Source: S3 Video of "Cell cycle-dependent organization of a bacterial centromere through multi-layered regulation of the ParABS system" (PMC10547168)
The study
B. bacteriovorus is a predatory bacterium that invades the periplasm of another bacterium, grows there as a filament with several chromosome copies, and divides into a variable number of daughters. The authors follow the segregation proteins ParA and ParB through this cycle. In bacteria generally, ParB binds parS sites near the chromosome origin, and ParA binds DNA and helps move the ParB-bound origins apart.

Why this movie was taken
To view both proteins in the same predator cell. The strain makes ParA-msfGFP (green) and ParB-mCherry (magenta) from their native chromosomal loci. Predators were mixed with E. coli prey (time 0), placed on an agarose pad at 27°C, and imaged by phase contrast (grey) and epifluorescence. A prey cell with a predator inside is called a bdelloplast. Single overlay panel, one frame every 8 min, clock running from 75 to 963 min. A scale bar is shown without a printed length (1 µm in the matching figure).

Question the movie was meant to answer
Where are ParA and ParB relative to each other, and do their positions and signal intensities change over the predator's cycle inside the prey?

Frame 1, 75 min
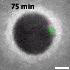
A *Bdellovibrio* predator has sealed itself inside an *E. coli* cell and is at an early stage of its intracellular cycle. The prey, normally a rod, is now a round, phase-dark bdelloplast, almost 3 µm across if the bar is 1 µm. Rounding follows when the invader remodels the prey wall. From its place in the periplasm, the predator digests prey contents and feeds its own growth. It copies its chromosome repeatedly without dividing, so it must spread several origins along one filament before septating into daughters.

ParABS should do that spreading. ParB loads at parS and marks origins, while ATP-bound ParA coats DNA. ParB stimulates ParA's ATPase, and the resulting ParA gradient pulls origins apart. Because both fusions come from native loci, their signals can report changing protein levels as well as position.

At 75 min, ParA-msfGFP forms one compact cluster at the bdelloplast margin, as expected for a small predator pressed against the prey envelope. It probably sits at one predator pole, but the predator's outline cannot be resolved. ParB-mCherry is weak and patchy, with no convincing focus, so no segregating origin can be identified. ParB may be scarce or not yet clustered at parS, and the faint patches could be background.

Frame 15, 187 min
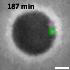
The predator stays in its early intracellular phase and shows no sign of segregating chromosomes. It has not visibly lengthened into a filament, and the bdelloplast keeps its size and shape. ParA-msfGFP holds its single cluster at the same place on the margin for almost two hours, which suggests anchoring at a pole rather than spread over a growing nucleoid. The cluster is moderately brighter by 187 min, perhaps because the predator is making more ParA or concentrating it locally. A small shift in focus could also contribute.

My first note may have been too dismissive of ParB: a weak ParB-mCherry patch keeps recurring beside ParA, roughly 0.6 µm away if the bar is 1 µm, so it probably belongs to the predator. It fades at times and never sharpens or splits. This could be a little ParB near an unsegregated origin, but it is too faint to show that a stable parS complex has formed or that replication has begun.

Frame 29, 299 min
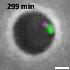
The predator now appears to be building a ParB-origin complex, a likely prelude to segregation. ParB-mCherry stays weak and intermittent until about 260 min, then gathers by 283 min into a clearer patch beside ParA, which is still there at 299 min. It lies further from the prey envelope than the earlier faint patch, yet still about 0.6 µm from the ParA cluster if the bar is 1 µm. The predator body may therefore be turning or growing inward, carrying the origin with it. Earlier work on *Bdellovibrio* links ParB clustering to the growth phase, so rising ParB or better loading at parS are both plausible; focus could add to the change.

ParA-msfGFP brightens further but stays at the margin, with a faint inward extension, so most of it remains polar rather than spread over the nucleoid. The single ParB patch has not split, and replication remains unproven. The bdelloplast itself barely changes.

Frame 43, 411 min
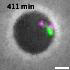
The predator has matured a ParB-origin complex and may have begun to move a second copy away from it. From about 339 min the diffuse ParB-mCherry patch tightens into a focus, bright by 371 min and still single at 395 min apart from a faint shoulder toward the prey envelope. More ParB, or denser loading around parS, would explain this. By 411 min there are two ParB patches about 0.7 µm apart (if the bar is 1 µm), one deeper inside the bdelloplast and one between ParA and the envelope. The deeper one is dimmer than the earlier single focus, as expected if two origins now share the ParB, although focus could contribute. The marginal patch is smeared by compression, so the split needs to persist to be convincing.

ParA-msfGFP leaves its polar cluster for the first time. At 403 min little remains at the pole, and most lies under the ParB focus and as a diffuse cloud on its far, inner side; by 411 min the bright cluster is back at the pole. ParA released near ParB and rebinding DNA further along would move like this. So the early polar cluster is not a fixed anchor, although a focus change at 403 min could exaggerate the shift.

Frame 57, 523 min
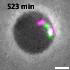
The predator now carries two separated ParB-origin complexes at opposite ends of its ParA zone. The marginal ParB-mCherry patch of 411 min is still there at 419 but not at 427 min. At 435 min a clear second focus appears beyond ParA, at the outer end of the labelled region. It is weak again at 443 and 459–467 min, distinct at 475, and strong from 499 min, about 0.9 µm from the inner focus if the bar is 1 µm. In other work, one of the first two origins is moved to the pole opposite the one where replication began (PMC11318664); an origin reaching the far pole here would fit.

ParA-msfGFP stretches from a compact cluster into a curved band along the envelope, probably following a lengthening predator. It lies mainly between the foci when the outer one is clearest (435, 475, 499–515 min) and reaches the outer end in between, where it overlaps ParB strongly by 523 min. ParA may be binding the nucleoid between origins and leaving it where ParB stimulates release, though polar ParA may also remain. Compression blurs the overlap.

The elongated inner focus could hold two unresolved origins. The bdelloplast keeps its size but begins to pale in phase, probably as the predator digests its contents.

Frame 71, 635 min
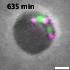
The predator now holds at least three separated ParB-origin complexes in one growing filament, so segregation is well established. A third ParB-mCherry focus appears by 563 min and persists. Two origins becoming three suggests that only one copy was duplicated, as earlier work on asynchronous replication in *Bdellovibrio* would predict, though overlapping foci could hide a fourth. The middle origin could derive from either neighbour. By 635 min it lies about 0.85 µm from the inner focus, up from 0.5 µm, if the bar is 1 µm. The foci trace an arc along the prey envelope, probably following the lengthening predator.

ParA-msfGFP has left its single cluster and now occupies the gaps between origins: mainly the outer gap at 563–579 min, both at 595, the outer again at 619, then mostly the inner at 635. ParA is probably being released by ParB and rebinding nearby DNA, perhaps oscillating, although sampling is too sparse to show a period. ParB now lies at both visible ends of the pattern, which weakens my suggestion that ParA stays polar.

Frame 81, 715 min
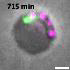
The predator has gone from three resolved ParB-origin complexes to at least four, so replication and segregation are continuing in the growing filament. At 683 min a second ParB-mCherry focus is first distinct about 0.5 µm inward of the outermost one (if the bar is 1 µm); it is lost at 691 and then clear at 699–715 min. It probably comes from duplication of the outermost origin. In other work, replication usually restarts at the invasive pole but can also start at the opposite pole late in long filaments (PMC11318664). By 715 min four foci lie along the envelope at fairly even intervals of about 0.7 µm, the spacing expected if each origin is being positioned for a future daughter.

ParA-msfGFP keeps redistributing: it shifts between gaps until 659 min, gathers in the inner gap at 667–675, spreads into a band by 683 that already reaches beyond the innermost resolved ParB, and by 715 min is concentrated there. My 635 min note was too quick to doubt polar ParA, although this pool could equally be on DNA ahead of an origin, or hide a faint ParB focus.

A curved predator outline emerges because the prey interior has paled steadily, losing more than half of its original phase contrast, as expected from digestion. No septa are visible.

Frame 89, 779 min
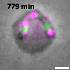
The predator keeps lengthening and spreading its origins. Its inner end, now visible by phase contrast, advances along the prey envelope, and the labelled arc grows from roughly 2.6 to 3.8 µm if the bar is 1 µm. From 763 min a new ParB-mCherry focus appears at this advancing end, beyond a ParA pool. It is clearest at 771 and only faint at 779, so a fifth origin is possible, perhaps from another duplication. Meanwhile the second focus from the outer end dims and is hard to follow, probably through focus or ParB turnover rather than loss of an origin.

ParA-msfGFP swaps ends within single 8-min intervals, and does so repeatedly: the large inner pool of 715 min is gone by 723, when ParA fills the outer gaps, is back at 731, and is gone again by 739. ParA then favours the outer part until an inner pool returns at 763; by 779 it sits in both an inner and an outer gap. That weakens a fixed polar store and favours repeated ParB-stimulated release and DNA rebinding. The alternation looks like oscillation, but 8-min sampling could alias a faster rhythm, so no period can be given.

The prey interior pales further and the bdelloplast becomes slightly angular, probably as the filament presses outward. No septa are visible.

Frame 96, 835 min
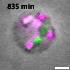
The predator, now longer than the prey margin easily accommodates, appears to be curling through the digested interior while keeping its origins spread. By 795 min five ParB-origin complexes lie along the filament, with ParA-msfGFP in the gaps between them. The faint focus near the inner end persists, supporting a fifth origin, and the second focus from the outer end is clear again, so its dimming was not loss. This alternation fits ParA binding DNA between origins and being released near ParB.

The inner end leaves the envelope by about 795 min and crosses the interior toward the outer end, reaching it by 819–827 min. By 835 min a phase-dark, ParB-marked end lies on the other side of the bdelloplast, with ParA beside it. If this is the same end, the filament swung about 1.4 µm in 8 min (if the bar is 1 µm), too fast for growth, so bending or uncoiling is likelier; a cell already cut free by septation could also move like this. The prey shell rounds again, perhaps as this relieves outward pressure.

About five ParB patches remain. Overlapping coils and focus make their order uncertain, and no septa can be resolved.

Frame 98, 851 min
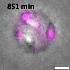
The predator is probably changing from one filament into separate daughters. The ParB-origin complexes now rearrange independently: the one at the prey margin that lay opposite the inner coils barely moves, while the others change position completely within each 8-min step. By 851 min that stationary ParB-mCherry focus sits inside its own phase-dark oval body, about 1.3 by 0.6 µm if the bar is 1 µm, a plausible daughter carrying one origin. Septation would uncouple the cells like this, although a filament end seen between overlapping coils could look similar, and no septum is resolved. The swing I attributed to bending at 835 min may already have been a freed cell moving.

ParA-msfGFP occupies two inner patches at 843 min but only one, mostly whitened by phase-bright material, at 851. The strong gap signal has declined, perhaps because segregation is ending, though focus may contribute. Four ParB patches are distinguishable; one may be hidden. The prey shell remains, so the predators have not been released.

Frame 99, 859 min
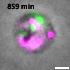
The predator progeny are probably still packed inside the prey shell but moving as separate cells. The ParB-origin complex at the margin again stays in place, with part of its phase-dark body still visible, while the inner signals are completely rearranged within 8 min. That repeated difference strengthens the case for septation, although coils of an undivided filament could also shift, and no septum is resolved.

ParA-msfGFP is again clear in two patches, one near the envelope and one deeper between ParB patches, with a third, fainter streak. I was therefore too quick to read the 851 min dimming as segregation ending: ParA had probably moved out of focus or been hidden by phase-bright material. Separate ParA pools could mean that each daughter inherits some.

ParB-mCherry forms a broad crescent about 1.7 µm long (if the bar is 1 µm) opposite the ParA-rich side. Overlapping or moving daughters probably explain it; ParB spreading from parS is possible, but the compact marginal focus argues against general dispersal. The prey shell still encloses them.

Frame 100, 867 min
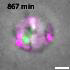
The predator progeny are still being reshuffled inside the prey shell, which favours separate, moving daughters over a fixed filament. The broad ParB-mCherry crescent of 859 min is gone 8 min later. Two adjoining patches, about 0.5 µm apart if the bar is 1 µm, now lie against the envelope, with another, whitened by phase-bright material, on a different side. Such rapid break-up suggests that the crescent was overlapping or moving cells, not lasting ParB spread from parS. Weak ParB haze between the patches could be out-of-focus daughters or soluble ParB.

The marginal daughter again barely shifts: its compact ParB focus sits toward one end of a tapered, phase-dark body about 1.3 µm long, as expected for an origin near a cell pole. No clear ParA accompanies it.

ParA-msfGFP is down to one strong cluster beside the paired ParB patches, plus a faint tail. Given its earlier reappearance, I would not call this loss. The shell still holds the progeny, and no septum is resolved.

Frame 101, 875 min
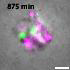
The prey shell now seems to be giving way, and the predator progeny may be starting to leave. The thin, round rim that still enclosed them at 867 min can no longer be traced: the outline has become ragged and angular, formed largely by the cells themselves, so the envelope has probably softened or lysed. One compact ParB-origin complex lies about 0.2 µm beyond the 867 min outline (if the bar is 1 µm), with a faint ParB-mCherry trail leading back inside, as expected if a daughter is pushing out. In other work, Bdellovibrio progeny escape through pores or by lysing the prey remnant. A focus change could also hide a thin, intact rim, and no daughter is clearly free yet.

The marginal origin barely moves, but the tapered body around it is no longer distinct, so that daughter may be turning or overlapped by others. About five ParB patches can be picked out, two of them paled by phase-bright material, consistent with the earlier five origins.

ParA-msfGFP is back in two patches about 0.8 µm apart, supporting hiding or redistribution rather than loss at 867 min. Each lies next to ParB, possibly in different daughters, but their boundaries remain unresolved.

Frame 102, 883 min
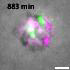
The predator progeny stay clustered and keep moving, so escape has not been shown. The ParB-origin complex that lay beyond the old prey outline at 875 min is gone from there, and the nearest ParB-mCherry patch now lies about 0.45 µm further in (if the bar is 1 µm). I probably read the start of exit too early: a daughter more likely swung outward and then back, although a cell that left focus could look the same. The thin round rim has not come back, so whether an envelope still holds the cells, or they simply stay together in the remains of one, cannot be seen.

ParB remains in about five patches, some overlapping, while their arrangement changes almost completely in 8 min. Only one compact focus stays near its earlier place at the margin, shifting about 0.2 µm. Persistent compact foci suggest that the daughters still keep ParB bound near parS.

ParA-msfGFP again forms two patches, now about 1.2 µm apart, one near the edge of the cluster and one deeper. They may belong to different daughters, carried along as the cells move, but ParA redistribution within cells is also possible. No septum is resolved.

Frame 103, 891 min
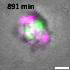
The predator progeny are still rearranging as a tight cluster, and the outline of the cluster changes with them. It draws in where a ParB patch sat at 883 min, while a phase-dark body now projects elsewhere. No continuous prey rim can be seen, so this outline is probably drawn by the cells themselves, perhaps pressing on a soft envelope remnant. No cell has separated from the group, so release has still not been shown.

ParB-mCherry has gone from that side and now forms a broad patch about 1.2 µm long (if the bar is 1 µm) at another edge, probably two or more overlapping daughters, as with the short-lived crescent at 859 min. The compact marginal origin moves no more than about 0.2 µm. Three or four patches can be told apart, so some origins are probably hidden.

ParA-msfGFP keeps two main pools. The one near the edge is broader, and the deeper one is whitened by phase-bright material, so their intensities cannot be compared reliably. No septum is resolved.

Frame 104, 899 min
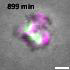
The predator progeny keep changing places within the cluster, and its outline again changes with them. Within 8 min the broad ParB-mCherry patch disappears from one side, where the outline draws in. Dimmer, diffuse ParB now fills the neighbouring side, which reaches about 0.3 µm further out (if the bar is 1 µm). Shifting daughters would explain this, with or without a soft envelope around them, and it again argues that the broad patches are overlapping cells rather than lasting ParB spread, although one part of the ParB signal is now clearly diffuse.

ParA-msfGFP leaves that bulging side and lies in two patches about 1 µm apart, separated by a thin strip of ParB. Moving cells could carry ParA there, but redistribution within cells is not excluded; phase-bright material pales both patches.

A phase-dark, elongated body about 1.2 µm long now stands out at the opposite edge, a plausible daughter with only weak ParB, perhaps because its origin is out of focus. The compact marginal origin stays put and is as bright as before, but since 859 min its small steps have added up to about 0.5 µm, so that daughter is no longer held at its old place. No cell has left the group, and no septum is resolved.

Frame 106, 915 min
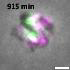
The predator progeny now look more like individual rods, and their compact ParB-origin complexes are losing brightness. The sharpest ParB-mCherry focus, at the margin, is about 40% dimmer by 907 min than at 899, and by 915 min the brightest ParB anywhere remains well below its earlier level. At 907 the ParB signal is broad but not smaller in total, so ParB may be spreading out within cells, or daughters may overlap; the patch breaks up by 915. ParA-msfGFP does not dim with it, which argues against a simple loss of focus. In a ParB-only strain filmed for the same study, foci likewise give way to a cell-wide signal after the daughters appear.

By 915 min a straight phase-dark body about 1.5 µm long (if the bar is 1 µm) lies obliquely across the cluster, and a shorter, ParB-marked one sits at the far edge. A coiled filament would be unlikely to reorganise this way within 8 min, which strengthens the case for septation, though no septum is resolved.

ParA-msfGFP joins two adjoining patches inward at 907 min, then by 915 lies along and beside the long rod. Phase-dark and phase-bright material may split one pool, so my counts of two ParA patches need not mean two daughters.

The rod's outer end reaches about 0.4 µm beyond the 899 min outline, but no cell has come free.

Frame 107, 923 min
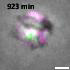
The predator progeny have reoriented again within the cluster, as expected of separate motile cells, and none has come free. The oblique rod of 915 min is no longer recognisable. A thick phase-dark body now lies at the far edge, and a thinner dark band crosses the cluster towards it. The place where the rod's outer end projected is now only a faint corner, so that end probably swung back, though the cell could have left focus; escape is not supported.

ParA-msfGFP has gone from beside that outer end. One strong pool remains about 0.4 µm from the rod's former inner end (if the bar is 1 µm), with a faint trace along the new band. Cell movement or ParA redistribution would both fit.

ParB-mCherry weakens further: its brightest point is now little more than a third of the level held until 899 min. A pale strip about 1.1 µm long lines the nearby edge, and the formerly compact marginal origin is dim and smeared. Since the ParA pool stays about as bright as at 915 min, focus alone is an incomplete explanation; the ParB clusters may be loosening, though compression and phase-bright material limit how sharply this can be judged. No septum is resolved.

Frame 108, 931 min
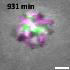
The predator progeny have rearranged again within 8 min but remain clustered. The thick phase-dark body has gone from the far edge, leaving a ParB-mCherry streak there, while a dark body now lies on the opposite side. Separate cells turning past one another would explain this, although cells entering and leaving focus could add to it.

About five ParB patches can be picked out, matching the five origins counted at 795 min. The pale strip of 923 min has broken up, as expected if it was overlapping daughters. The patches recover only partly, to about half the peak brightness held until 899 min, and some are long and diffuse rather than compact. A patch near the former marginal origin can still be picked out, now about 0.7 µm from where that origin lay at 851 min (if the bar is 1 µm) and still dim. ParB therefore appears less tightly clustered than before, though cell-sized overlap cannot be ruled out.

ParA-msfGFP now forms two strong pools about 0.8 µm apart, the smaller lying between two ParB patches. These pools probably came into view or redistributed, since 8 min is short for so much new protein. Daughters may therefore retain ParA, but without visible septa neither pool can be assigned to one cell.

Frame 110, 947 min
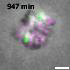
The predator progeny are still reshuffling within the cluster, and the two ParA-msfGFP pools now probably belong to different daughters. The pools lay about 0.8 µm apart at 931 min (if the bar is 1 µm). By 939 min one sits at the edge and the other deep inside, with a broad ParB-mCherry crescent between them. By 947 min they are about 1.8 µm apart, farther than the 1.2–1.5 µm length of the likely daughters seen earlier. One long undivided filament could also span this distance, and no septum is resolved.

A thick phase-dark body at the edge at 939 min is gone by 947, when another appears across the cluster, as expected of turning cells.

The ParB crescent breaks into dim, poorly bounded patches, the weakest ParB since it first clustered strongly, and the marginal origin can no longer be followed. This continues the decline since 907 min, while ParA stays bright. In the ParB-only strain from the same study, foci give way to a diffuse signal around the time daughters separate and leave, so these daughters may be dismantling their ParB clusters after replication has ended. Overlap and focus could still exaggerate the loss. No cell is free.

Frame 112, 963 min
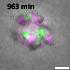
The predator progeny end the movie still clustered, with ParB only partly gathered. ParB-mCherry patches are brighter again at 955–963 min, and about four are distinct at 963, so ParB clustering is not gone. They reach only about half the peak brightness held until 899 min, however, although phase-bright material no longer covers much of the cluster. The fall since 907 min is therefore probably real, through looser clusters or less ParB, while turning cells and focus explain part of the dip at 947.

The two ParA-msfGFP pools close from about 1.8 µm to 0.9 µm, then lie about 1.1 µm apart at 963 (if the bar is 1 µm). That separation now fits within one daughter's length, so the case for different daughters rests on their independent movement. Each pool lies beside ParB rather than coinciding with it, and weaker ParA lies between two other ParB patches. ParA binding DNA away from ParB-bound origins would produce this, although overlapping neighbours could too.

The outline draws in where a ParB-marked body protruded at 947 and becomes lobed elsewhere, following the cells. No prey rim or septum is resolved, and no daughter leaves on camera. On agarose, progeny normally leave the remnant by gliding (PMC9140294), which these have not begun to do.

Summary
A *Bdellovibrio* predator digests its *E. coli* prey from the periplasm and copies its chromosome repeatedly before dividing. ParB clusters mark the origins, and ParA, bound to DNA and released by ParB, probably helps space them. From 75 to about 260 min the small predator kept one peripheral, probably polar, ParA cluster, with only faint, intermittent ParB. ParB gathered into a patch by 283 min and a bright focus by 371. ParA first left its pole at 403 min. A second ParB focus appeared at the far side of ParA at 435 and was steady from about 499. Resolved foci then rose to three (563), four (683–715) and five (795) along the lengthening filament, with ParA redistributing among the gaps. The prey interior paled steadily from about 400 min, consistent with digestion. From about 843 min the ParB-marked bodies rearranged within 8-min steps, probably as separate moving daughters, although no septum was resolved. The prey's round rim was last seen at 867 min. Compact ParB foci dimmed from 907 min while ParA stayed bright, and no daughter had left by 963.

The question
Mostly yes, up to about 800 min. ParA starts as a peripheral cluster beside little or no detectable ParB (75–260 min), then lies largely between ParB foci (435–515 min) and in the gaps between several (563–795 min; 635 is the clearest frame), moving from gap to gap. After 843 min, moving, overlapping cells obscure the relationship, though the two proteins often still lie side by side (859, 963). Intensities also change. ParA is present throughout, and its cluster brightens early. ParB goes from faint to bright foci between 283 and 371 min, stays bright to 899, and then falls to about half its peak or less, which ParA does not. Overlap, phase brightness and compression limit detail, and focus brightness alone cannot separate protein level from clustering. Released daughters are never seen.

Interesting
1. *ParA swaps places quickly.* Its main pool switches between gaps, and between the two ends in successive frames (715, 723, 731, 739 min). The ParA-only movie also shows it changing ends. ParB-driven release and DNA rebinding could cause this, perhaps as oscillation. The relocation is fairly certain, the mechanism is not. Image every 10–30 s and compare ParA ATPase or DNA-binding mutants.

2. *One end stays fixed, then comes loose.* The outer ParB focus stays within about 0.2 µm of the original ParA site from about 499 to 859 min, then drifts about 0.5 µm by 899. The filament end may be attached or just wedged until division. The third origin first appears near the inner focus and the fourth near the fixed end; in other work replication restarts mostly at the invasive pole, and at the other pole only late in long filaments (PMC11318664). Which end is invasive here is a guess. Label that pole (for example with RomR) and track in three dimensions.

3. *ParB fades before release, and release is missing.* In other work the full cycle takes about 4 h (PMC6985089). Here it is unfinished at 16 h. The ParB-only cell releases progeny by about 680 min, while the ParA-only cell still shows clustered progeny at 980, so the delay is not peculiar to the double label. Progeny leave agarose-mounted remnants by gliding (PMC9140294), so poor gliding, light, the pad or the fusions could hold them. One cell per strain proves nothing; compare many, with untagged strains and light doses, and image until release.

